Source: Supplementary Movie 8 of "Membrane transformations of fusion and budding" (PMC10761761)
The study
The authors review live super-resolution (STED) imaging of the plasma membrane during exocytosis and endocytosis, mainly in bovine adrenal chromaffin cells in primary culture. In this system a 1-s depolarisation through a whole-cell pipette is used to induce exo- and endocytosis.

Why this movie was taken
It belongs to the set on membrane shape during endocytosis. Green is PH-domain probe (PHG), which binds PtdIns(4,5)P2 and labels the cytosol-facing leaflet of the plasma membrane. Red is Atto 532 (A532), a cell-impermeable dye in the bath solution. Top panel: green; middle: red; bottom: both superimposed. Each frame is a single XZ (side-view) plane at the cell bottom: cytoplasm lies above the green line, a thin layer of bath and then the coverslip (not visible) below it. Frame width 1.8 µm. Played at real time; no clock is printed and the frame interval is not given for this movie. STED resolution is about 60-80 nm.

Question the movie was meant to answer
Does the shape of this stretch of plasma membrane change over time, and how does the bath dye signal relate to it?

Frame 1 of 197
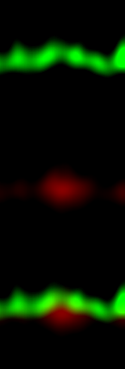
The basal plasma membrane of a chromaffin cell, seen edge-on, is gently arched into the cytoplasm, with bath fluid filling the hollow beneath it. Chromaffin cells release catecholamines and peptides when depolarisation opens calcium channels and dense-core vesicles fuse with this membrane; endocytosis then retrieves membrane. In earlier work on these cells, flat membrane was seen to become Λ-shaped, then Ω-shaped, then a closed O, with forces from actin and dynamin implicated. PHG binds PtdIns(4,5)P2 and so traces the cytosolic leaflet, while A532 cannot cross the membrane and reports space open to the bath. Together they should show whether this stretch bends, and whether any pocket stays connected to the outside or pinches off.

At present PHG forms a continuous, undulating line with a shallow central dome, roughly 150 nm high and several hundred nanometres wide. A532 is concentrated directly under the dome and faint on either side, where the membrane probably lies close to the coverslip and leaves little room for fluid. The hollow is broad-based, with no resolved neck, so it is open to the bath. It could be an early endocytic invagination, a remnant of a fused vesicle, or simply uneven adhesion; one frame cannot distinguish these, or show whether stimulation has occurred.

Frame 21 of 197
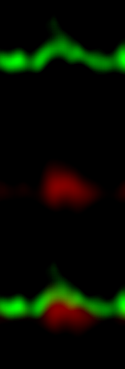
The membrane at the dome's crest appears to be pulled into the cytoplasm. Until about frame 16 the dome mostly fluctuates around its starting shape. By frame 17 PHG forms a small peak on one shoulder, and through frames 19-21 a faint, thin spike reaches roughly 200 nm further inward from near the crest. The dome's underside is then about 200 nm above the neighbouring membrane, against about 150 nm at the start, and its profile is steeper and more Λ-like. A532 follows the rising underside of the dome, so the hollow still fills from the bath through a wide mouth, with no neck.

A narrow spike at the tip of a bending membrane suggests a force concentrated at a point, probably from actin filaments attached to the inner face. In earlier work on these cells, similar spikes of about 100-500 nm came and went at the growing tip of Λ profiles, with actin filaments and dynamin found there (PMC9237132). A532 is not detectable in the spike, but a lumen below the STED resolution could hold too little dye to see. The spike lasts only three frames so far, so a passing tubule or nearby PHG-labelled membrane remains possible.

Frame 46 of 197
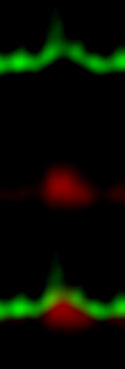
The membrane at the dome seems to be pulled inward in repeated, short-lived episodes rather than in one steady advance. The first spike shrinks to a blunt peak by frame 22, but spikes return at frame 27, at frames 29-31 and at frames 36-37, each gone within a few frames. At frames 45-46 PHG forms the tallest yet, roughly 400 nm long and, by frame 46, broad at its base. The underside of the dome does not keep pace: it fluctuates between about 190 and 240 nm above the neighbouring membrane, so only some 50 nm of the first rise is retained, a change near the resolution limit.

Recurrence near one spot makes an unrelated passing tubule less likely and fits a persistent attachment site, probably actin that pulls and then slips or relaxes against membrane tension. A tether swaying in and out of this single XZ plane would look similar. PHG also dims along the whole line around frames 27-38 and partly recovers, probably from focus or bleaching, so some faint spikes may have been missed.

A532 stays broad and of similar brightness under the dome, with none detectable in the spike, so the hollow remains open to the bath and shows no sign of narrowing toward an Ω.

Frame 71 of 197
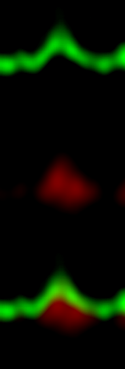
The membrane at the dome now seems to be holding part of its inward displacement, so the repeated pulls are beginning to leave a lasting Λ shape. PHG still forms spikes that come and go over the crest, broad at frame 54 and brighter at frame 63, but between them the crest no longer relaxes to its rounded starting form. The underside of the crest steps up between about frames 56 and 62, from roughly 240 to 300 nm above the neighbouring membrane, and stays near that level on average. By frame 71 both flanks converge on a peak, although the mouth of the pocket is still about 650-700 nm wide.

A532 supports real deepening: its upper edge has risen unevenly and become pointed, so bath fluid fills the growing apex. Its base stays broad, with no neck and no sign of closure.

Probably actin, perhaps bundled by dynamin, keeps pulling near one attachment site while something, perhaps a scaffold or added cortical actin, resists recoil. Faint PHG patches apparently detached above the crest at frames 59 and 67 are more likely a tether leaving the imaging plane than vesicles, since spikes recur there.

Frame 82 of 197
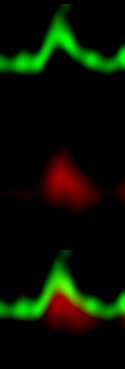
The membrane is keeping its Λ shape and deepening it, with the strongest steepening late in this interval. PHG shows spikes at the crest that change within a few frames: an oblique one at frames 74-75, a faint curved one at frame 77, little more than a short tip at frame 78, then a taller one at frame 82 that runs out of the imaged area. Their bases stay at the crest while their outer ends shift, which fits a flexible tether anchored there and probably drawn by actin, swaying partly out of this plane.

Between spikes the flanks stay raised, supporting the idea that displacement is being retained. The underside of the crest holds at about 320-335 nm through frame 81 and reaches about 355 nm at frame 82, roughly 40 nm above its average around frame 71. One flank is clearly steeper than the other, about 60° against 35°, so the pull or the resistance is probably uneven.

A532 fills the rising apex, and its summed signal is about a quarter higher, probably because more bath fluid occupies the pocket. The mouth stays about 650 nm wide, so the membrane is being drawn up from a fixed footprint, as in earlier work where the base of growing Λ profiles stayed constant (PMC9237132). There is no neck.

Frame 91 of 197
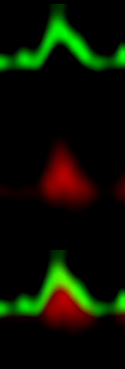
The membrane holds its Λ shape, and the pull on its crest now looks more sustained than episodic. PHG shows a spike above the crest in every frame. It fades and bends at frames 87 and 88, then by frame 89 again runs out of the imaged area. This favours an anchor that stays engaged, probably through actin, although a tether remaining longer in this plane would look the same.

The underside of the crest rises another 30-50 nm by about frame 85, near the resolution limit, and then levels off at roughly 385 nm. The gentler flank bulges and sags from frame to frame; at frame 91 it is straighter and steeper and meets the basal membrane closer to the crest, making the Λ more symmetrical in that frame. The mouth is still about 650-660 nm wide at frames 88-90 and narrower only at frame 91, so one frame cannot be read as constriction of the base.

A532 is slightly brighter and its faint tip reaches higher into the crest. Bath fluid may be entering the base of the spike, but blur across the thin membrane could also explain this overlap. No neck has formed.

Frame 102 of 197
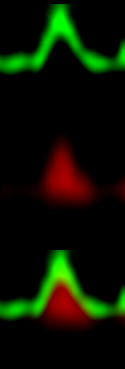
The pull on the crest now looks continuous: PHG shows the spike in every frame and running out of the imaged area, with no relapse to a blunt crest. The underside of the crest resumes its rise, from about 385 to 455 nm above the neighbouring membrane, climbing through frames 95-102 rather than in one step. The flanks draw closer together near the top, and the gentler one becomes concave at frames 93-98, steep above and flaring into a low shoulder. A tent-like profile like this is expected when a point force, probably from actin, draws membrane up against tension; a curved coat alone would favour a rounded dome.

PHG brightens and thickens at the spike's base from frame 99. Two flanks too close to resolve could sum there, though a tether lying better in this plane or local PtdIns(4,5)P2 enrichment would look similar.

A532 narrows toward the apex but keeps a broad, open base about 650 nm wide, with no neck. Its peak brightness hardly changes while its summed signal edges up with the deeper pocket, and its faint upper tip extends further above the resolved underside of the crest. That fits bath fluid filling the added depth, perhaps into the spike's base.

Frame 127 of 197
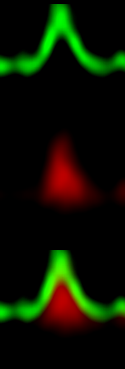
The membrane's deepening slows sharply and it holds a Λ shape, so the inward pull and the opposing membrane tension seem to be nearly balanced. The underside of the crest averages about 460-470 nm above the neighbouring membrane for most of the interval and about 490 nm by its end, a rise within the resolution limit.

PHG shows a burst at frames 103-105, when the spike becomes thick and bright as far as the edge of the imaged area. The upper part dims to about a third of that by frame 121, then partly recovers. The spike is never lost, which fits a sustained anchor, probably actin, with the tether or membrane folded around it shifting in and out of this plane. PHG patches brighten at the crest or along either flank and fade, but on average the crest keeps the extra PHG it had at frame 102, neither adding to it nor losing it. By frame 127 the flanks are almost equally steep and curve smoothly outward into the basal membrane, still tent-like.

A532 fills the pocket throughout, with only small brightness changes. The mouth remains nearly 700 nm wide, so no step toward an Ω, such as dynamin-type constriction of the base, is visible yet.

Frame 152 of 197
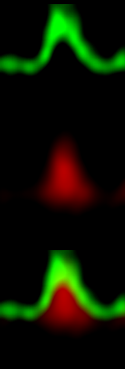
The membrane keeps its Λ shape at about 490-510 nm, while the point where it is pulled becomes slightly less sharply focused. The underside of the crest changes from a narrow peak to a somewhat rounder arch from about frame 139. At frame 152 it is about 60 nm lower than at frame 127, but the average over neighbouring frames falls by only some 10 nm, so this is fluctuation rather than retreat. One flank is again steeper than the other, so the near-symmetry of frame 127 was not stable.

PHG above the crest broadens at frame 139, narrows at frame 144, and broadens again at frames 148-152, ending with a bright side and a dimmer shoulder. Despite these swings, more PHG lies over the crest than before frame 127, and what leaves the imaged area is now a broad band, roughly 200-300 nm across, rather than a thin spike. The membrane is probably still held from inside, perhaps by actin attached over a wider or shifting area. A tether tilting through this plane, or a second fold beside it, could give the same profile.

A532 fills the rounded apex and remains continuous with a wide base. Rounding at the top without narrowing below is not yet a Λ-to-Ω transition; no neck has formed.

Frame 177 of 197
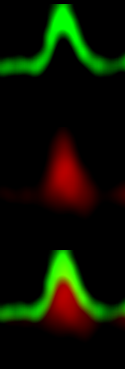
The membrane regains a sharper Λ, so the pull on its crest again looks concentrated, but the structure above the crest is becoming thicker. By frame 156 PHG has lost the split top of frame 152 and tapers to a single column. From about frame 157 that column is bright out to the edge of the imaged area in nearly every frame, with a side shoulder at frame 169, and is roughly 300 nm across. The underside of the crest averages about 520 nm by frame 177, some 35 nm higher than around frame 152, so the rounding there is better read as a passing fluctuation.

PHG also brightens and fades repeatedly along the gentler flank, at its foot at frames 160 and 164-165 and on its lower slope at frame 173. This could be a brief PtdIns(4,5)P2-rich patch, a small fold or membrane passing close by; no matching A532 pocket appears there.

A532 stays continuous with the wide base, and now extends faintly well above the resolved underside, into the PHG column. Part of this is blur, but together with the widening it suggests that bath fluid enters an upper lumen too narrow to resolve, so the pit may be deeper than its visible underside. The pit remains a Λ, open to the bath, without a neck.

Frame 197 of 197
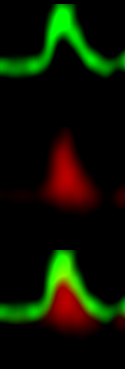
The membrane ends the movie still holding its Λ, with no net deepening over this interval: the underside of the crest stays within about 50 nm of its level at frame 177. PHG keeps a thick, bright column above the crest throughout, broad at frames 190-194 and leaning over the steeper flank at frame 197, while the other flank again slopes more gently. These shifts probably reflect flexible membrane and uneven tension around a sustained pull, probably by actin. Brief PHG patches on either flank fade within a few frames, whereas the extra PHG over the crest persists. That is lasting thickening, more simply explained by two closely spaced walls or folded membrane than by PtdIns(4,5)P2 build-up, though this probe cannot separate them.

A532 still fills the apex, extends faintly into the column and joins the wide base without a lasting loss of signal. In earlier work on these cells, dye in a sealed pocket dimmed because bleached molecules could not be replaced (PMC9237132); its persistence here fits continued exchange with the bath. This stretch therefore went from shallow dome to Λ and stayed there, its mouth still nearly 700 nm wide, without visible Ω formation or fission.

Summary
In chromaffin cells, exocytosis adds vesicle membrane and endocytosis retrieves it. Earlier work on these cells described flat→Λ→Ω→O bending, with actin and dynamin pulling the Λ inward from a base of constant width, and dynamin then constricting that base (PMC9237132). Here the basal membrane went only as far as Λ. With no clock or frame interval, times are frame numbers.

At frame 1, PHG traced a shallow dome roughly 150 nm high. From about frame 17, PHG-labelled spikes came and went at its crest, while its underside rose to only 190-240 nm. It stepped up to about 300 nm around frames 56-62, to about 385 nm around frames 82-85 and to about 455 nm by frame 102, as the spike became continuous. Deepening then slowed, adding some 70 nm to end near 525 nm. Throughout, the mouth stayed about 650-700 nm wide, so the pit grew taller without its base closing. The spike thickened into a bright band roughly 300 nm across. Actin and dynamin pulling against membrane tension is the likely mechanism, but none of these was measured. Whether or when the cell was depolarised is not shown.

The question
Yes, the membrane changes shape: a shallow dome becomes a steep Λ (frames 1, 71 and 91), which then persists (frames 152 and 197). A532 follows the underside of PHG throughout, becoming tall and pointed as the pit deepens. Its summed signal rises about 2.4-fold, closely tracking pit height, and is not lost afterwards. Its broad base remains, so the pocket looks open to the bath, with no resolved neck or closure.

The movie answers clearly for shape and dye position in this plane. It answers only partly for mechanism and fate: one XZ plane misses neighbouring membrane, the structure above the crest leaves the imaged area, and recording stops before any further transition.

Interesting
1. Spikes recurred at one site before the Λ held, and the height then rose in steps. This could be a ratchet in which actin pulls, slips and then stabilises. Recurrence is clear; the mechanism is a moderate-confidence guess. Earlier imaging found actin filaments on such spikes, and blocking actin or dynamin reduced Λ formation (PMC9237132). The untested part is to disrupt polymerisation after the first spike and see whether height already gained is kept.

2. PHG above the crest roughly doubles while PHG in the neighbouring membrane falls, and A532 extends increasingly far into that thick band. The upper pit may therefore contain an unresolved narrow lumen, making the pit deeper than its visible underside. Folded membrane, out-of-plane walls, blur or PtdIns(4,5)P2 enrichment could contribute. The change is clear, its cause uncertain. Compare PHG with a lipid-independent membrane marker in several adjacent planes and a taller imaged area.

3. The mouth does not narrow as the pit deepens, so pulling and base constriction look separable here. The pit may be stalled because constriction never starts. Confidence is moderate for the constant base and low for the reason. Follow dynamin around the base of held Λ profiles, and test whether those that gain it go on to Ω.

